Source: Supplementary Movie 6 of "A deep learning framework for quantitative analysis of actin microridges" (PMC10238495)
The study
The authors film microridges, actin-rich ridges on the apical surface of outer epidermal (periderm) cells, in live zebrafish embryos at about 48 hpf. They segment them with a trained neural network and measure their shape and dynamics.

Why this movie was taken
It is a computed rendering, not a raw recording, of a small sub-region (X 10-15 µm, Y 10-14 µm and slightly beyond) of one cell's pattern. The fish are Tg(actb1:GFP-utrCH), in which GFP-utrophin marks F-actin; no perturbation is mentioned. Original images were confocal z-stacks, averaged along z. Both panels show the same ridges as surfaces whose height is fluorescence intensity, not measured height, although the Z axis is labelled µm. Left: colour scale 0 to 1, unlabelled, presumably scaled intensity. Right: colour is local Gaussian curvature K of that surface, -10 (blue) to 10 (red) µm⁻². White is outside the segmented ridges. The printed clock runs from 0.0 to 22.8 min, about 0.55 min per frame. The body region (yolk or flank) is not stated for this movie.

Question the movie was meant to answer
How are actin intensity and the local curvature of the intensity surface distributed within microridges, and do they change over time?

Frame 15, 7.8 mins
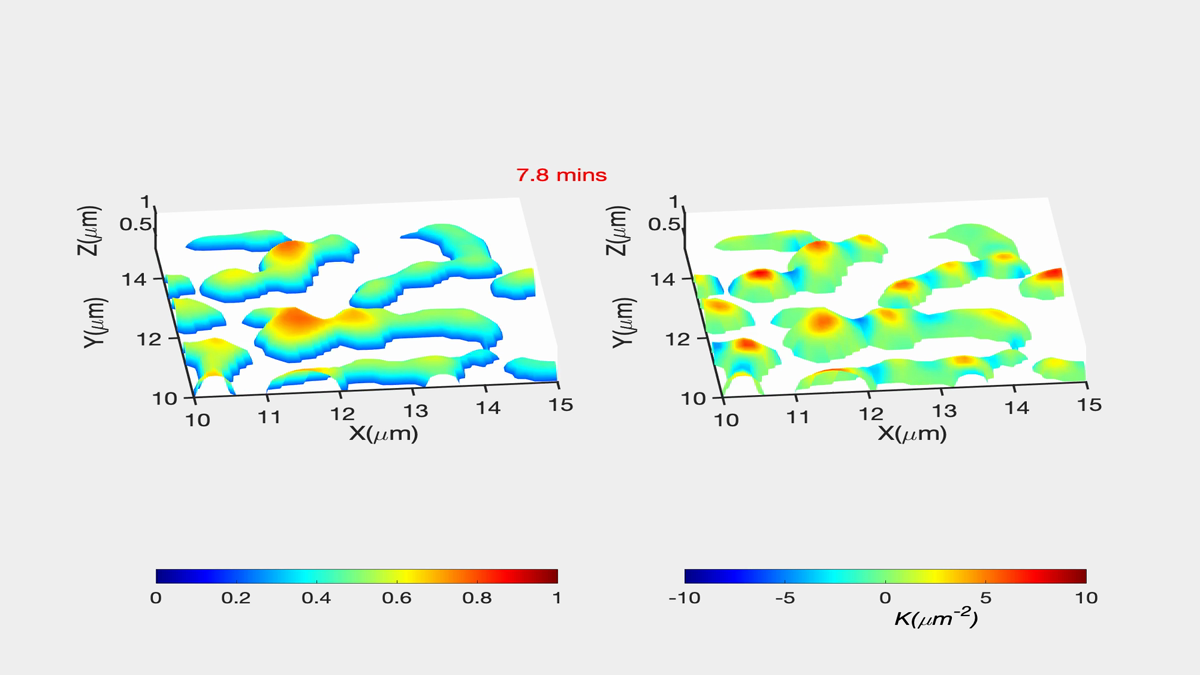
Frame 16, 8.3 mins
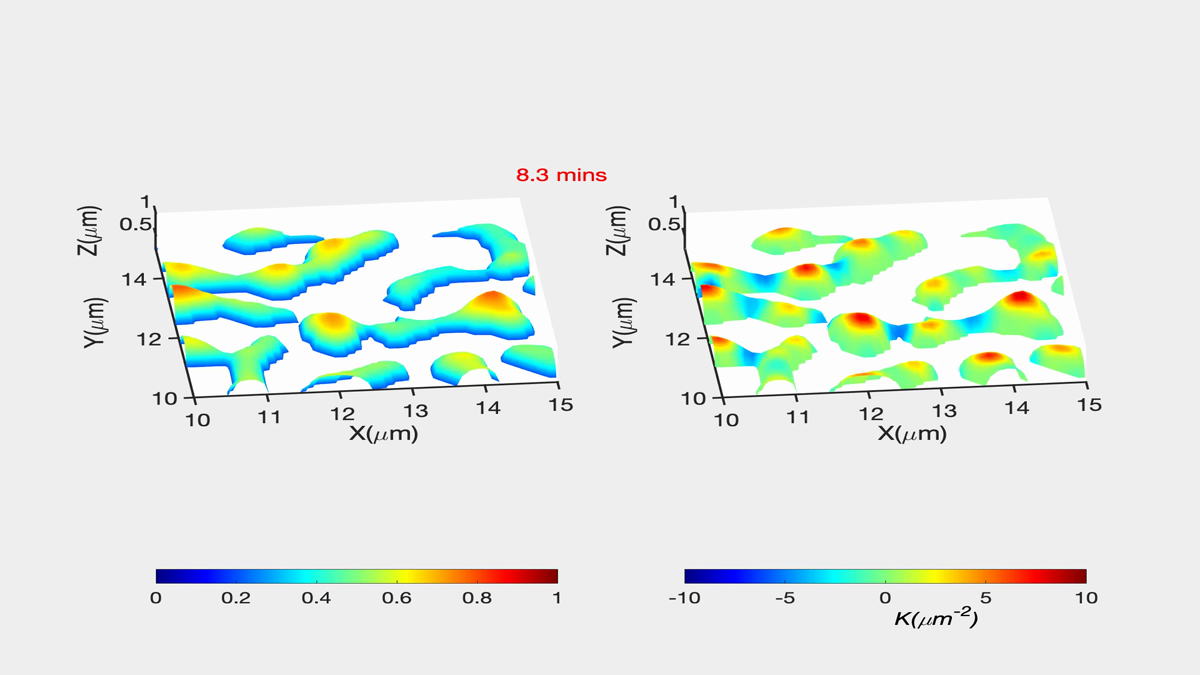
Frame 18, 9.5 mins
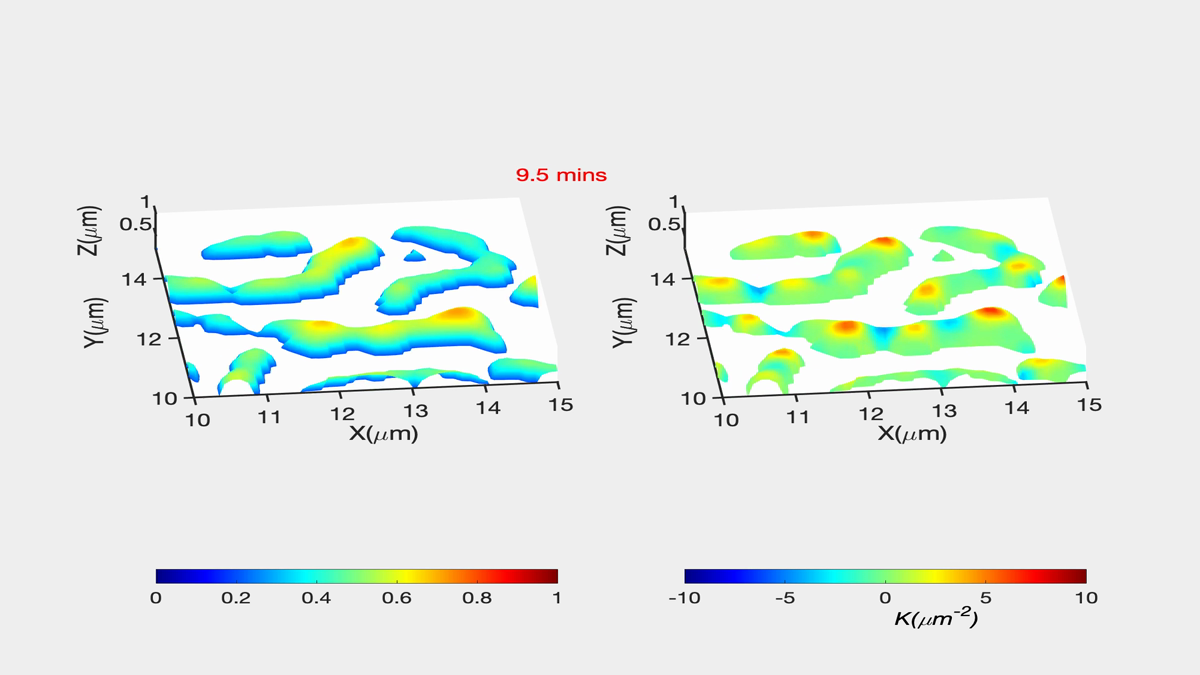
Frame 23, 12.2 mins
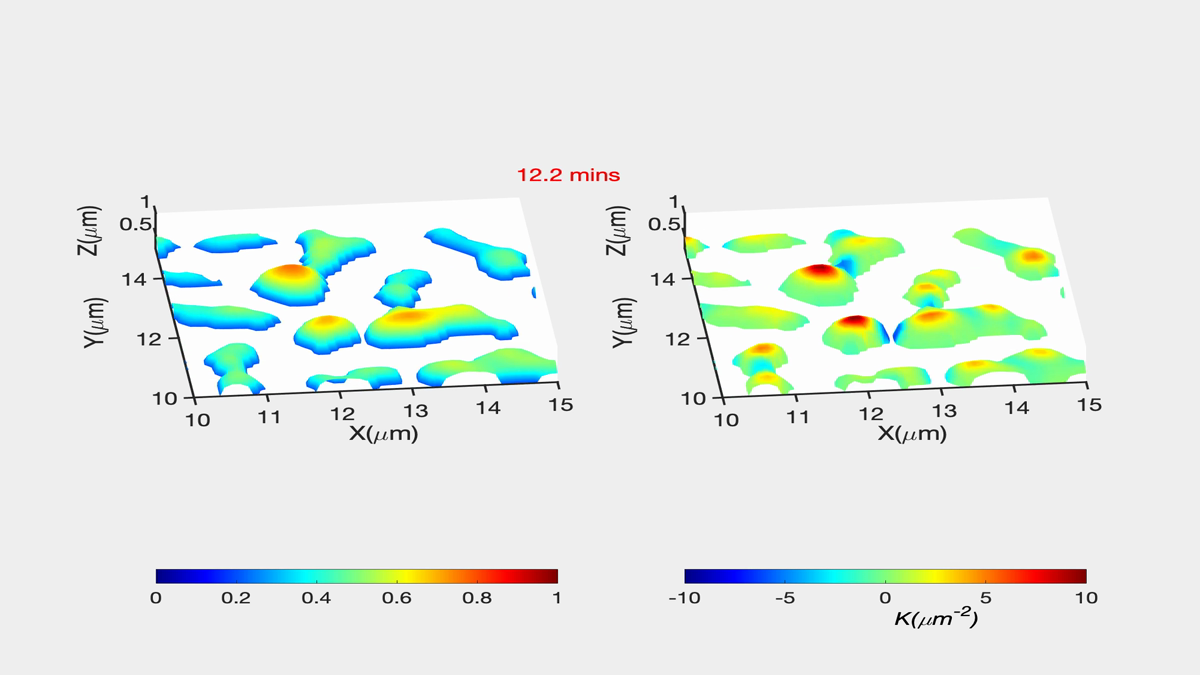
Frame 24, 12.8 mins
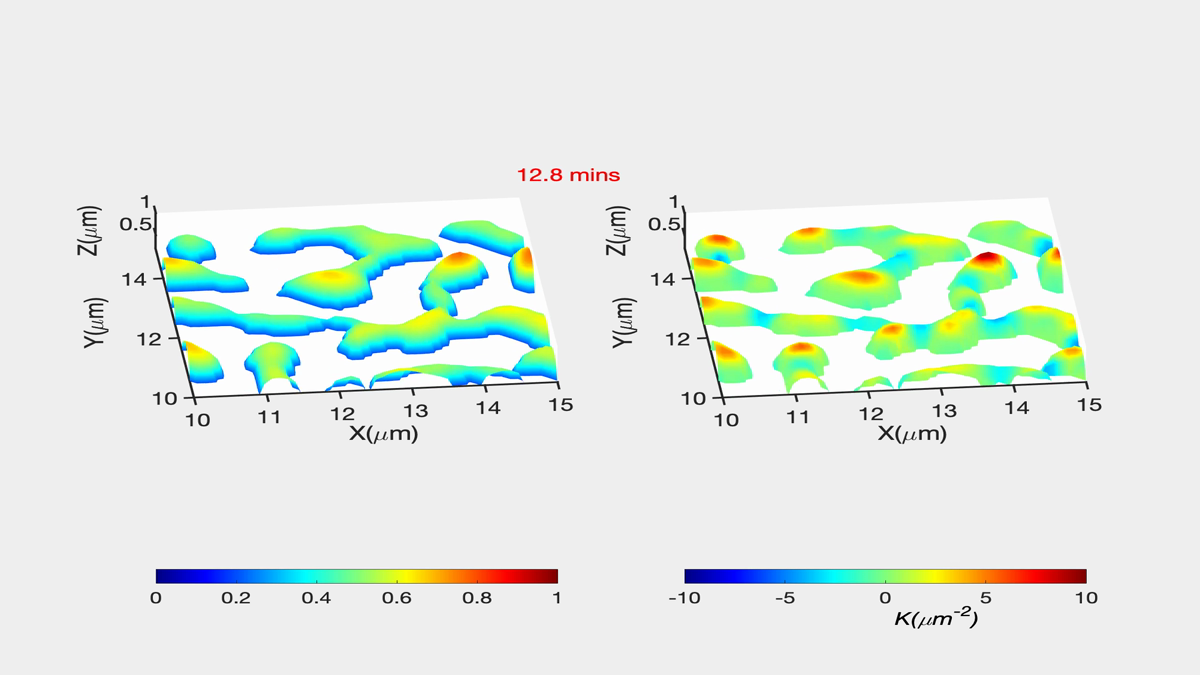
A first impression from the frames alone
Ridges look longer, smoother and more connected when the whole cell dims. Seen: at 6.7, 15.6, 17.2 and 20.0 minutes, when the notes report a whole-cell drop of roughly 10-20%, the central ridge or chain is long and continuous with mostly modest curvature. At 13.9, with a bright mound, small ridges are in pegs. A fixed intensity threshold should break ridges when signal falls, so persistence or gain of links is unexpected. Inference: the apical cortex may alternate between a relaxed state, with actin spread along ridges, and a contracted state, with actin gathered into mounds and links emptied. Rivals are defocus, which lowers peaks and blurs gaps, and a network that compensates for brightness. The fit is imperfect: a link was lost during the dip at 11.1 minutes, and 3.9 was dim but fragmented.

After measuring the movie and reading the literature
Dim frames reflect rescaling; ridges do not lengthen
In the one skin cell shown, each frame appears to be rescaled to its own brightest spot, so the "whole-cell dimming" cannot be read as loss of actin, and over the whole cell the ridges are not better connected in dim frames.

What cannot be tested comes first: no unscaled stack, membrane or myosin signal exists here, so absolute actin level, focal plane and contraction remain unmeasured.

The proposal was that the apical cortex relaxes, dims and spreads its actin into long joined ridges, then contracts into mounds. Movie 6 is a crop of the yolk cell in Movie 1, so the whole cell could be measured: one cell, 43 frames, plus one independent flank cell, 21 frames.

The frames named are dim on screen. But the display maximum is 255 in 43 of 43 and 21 of 21 frames, in a spot about one or two camera pixels across in Movie 1. I infer scaling of each frame to its hottest spot; no text read says so. All 10 dips in Movie 1 are one common factor that nearly vanishes against the 90th percentile. Real uniform loss would also vanish in that test; the fixed maximum is what points to scaling. A dip means that the hottest spot stood out more from the rest. Which of them changed is unknown.

Connection does not rise with dimming. Three of the four named frames do have above-median ridge lengths, which explains the first impression. Yet among all 10 dips the longest piece falls below its local median in 7 and rises in 2. Over the cell, displayed brightness and length-weighted ridge size correlate at +0.58, +0.43 after detrending. My own Laplacian mask gives a weaker relation that loses significance on detrending, and piece number is unrelated. The crop shows no relation; in the flank cell junctions rise with brightness. The careful conclusion is no gain when dim, rather than a proven reverse law.

Survival of links is not surprising. The masks come from Laplacian labels and a trained network. My Laplacian mask hardly changes when dimmed, whereas a fixed threshold shatters; the authors' network itself was not run.

Flatness is mixed. Since K treats intensity as height, dimming by 0.82 cuts the strongly curved fraction by two thirds. But frames 29 and 32 remain smooth after equalising, so their contrast was truly low. Low contrast goes with longer networks (-0.60), a relation that fades on detrending, is absent in the flank cell, and is mimicked by blur.

The paper reports joining, splitting and moving bright clusters, as did earlier work. Published contraction promotes joining, opposite to the inferred cycle. What remains is a caution about comparing brightness or K between time points in this movie.

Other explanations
1. Low-contrast frames fill gaps (defocus or changing set of averaged planes): about 45% as a contributor, not exclusive with the above. For: length-weighted size vs relative contrast -0.60, partial vs CV given brightness -0.43; 1- and 2-pixel blur raises it from 202 to 242 and 411. Against: detrended CV relation -0.22, p 0.15; Movie 2 -0.01; fine/coarse index 0.259-0.269 in the four frames vs 0.244 after 1-pixel blur, so no blur that large is seen.
2. Whole-cell relaxation/contraction cycle: about 3%. For: 3 of 4 named frames above median length; frames 29 and 32 smooth after equalising. Against: sign reversed over the cell, 7/10 dips have a shorter longest piece, absent in Movie 2, and published contraction promotes joining. Myosin and membrane were not imaged: mechanism untested.
3. Network compensates for brightness: likely true in effect, but tested only with my own Laplacian mask, not the trained network.
4. Window jitter: frame-to-frame shifts up to about 7 screen pixels (~0.5 um) may cut ridges at the crop edge.
5. Bleaching or saturation: poor fit; dips are brief and the peak is a tiny spot, not a broad plateau.

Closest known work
Nearest: PMC10238495 (source, opened), the same cell; it already reports ridge joining/splitting and bright clusters. PMC4309568 (passages opened): GFP-UtrCH microridges bend, break and connect; assembly maintained under myosin II inhibition; no whole-cell dimming. PMC7535935 (passages opened): cites van Loon 2020 (not opened, not found) that pegs coalesce through cortical myosin contraction, opposite in direction to the reader's inference. PMC11942550 (passages opened): in Xenopus multiciliated cells a calcium burst with contraction gives fewer separate actin structures and more junctions; different cell type. Left as new: no biology, only a caution on reading brightness and K over time in this movie.

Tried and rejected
Results that weaken my own reading: 3 of 4 named frames are above median length; piece count does not follow brightness (-0.21, p 0.17) and is slightly lower in 5 of 10 dips; with my own Laplacian mask the positive brightness relations lose significance after detrending (length-weighted size +0.27, p 0.085; longest +0.23, p 0.15), and only pieces stays marginal (-0.31, p 0.045); in Movie 2 only junctions, ends and detrended area follow brightness; the K fraction does not follow raw brightness significantly without detrending, and reverses on equalising. So 'reversed' holds for the published masks of one cell; the safe statement is 'no gain of connection when dim'. The 90th-percentile test cannot tell real uniform dimming from scaling. The top-peaks list in a check was spoiled by plateau pixels. My K differs from the authors' in pixel grid. Circular shift supports the length-weighted relation (0 of 42 shifts as high), but displayed brightness is itself relative to the hottest spot, so no biology is claimed from it. Many measures were tried without correction for multiple tests.

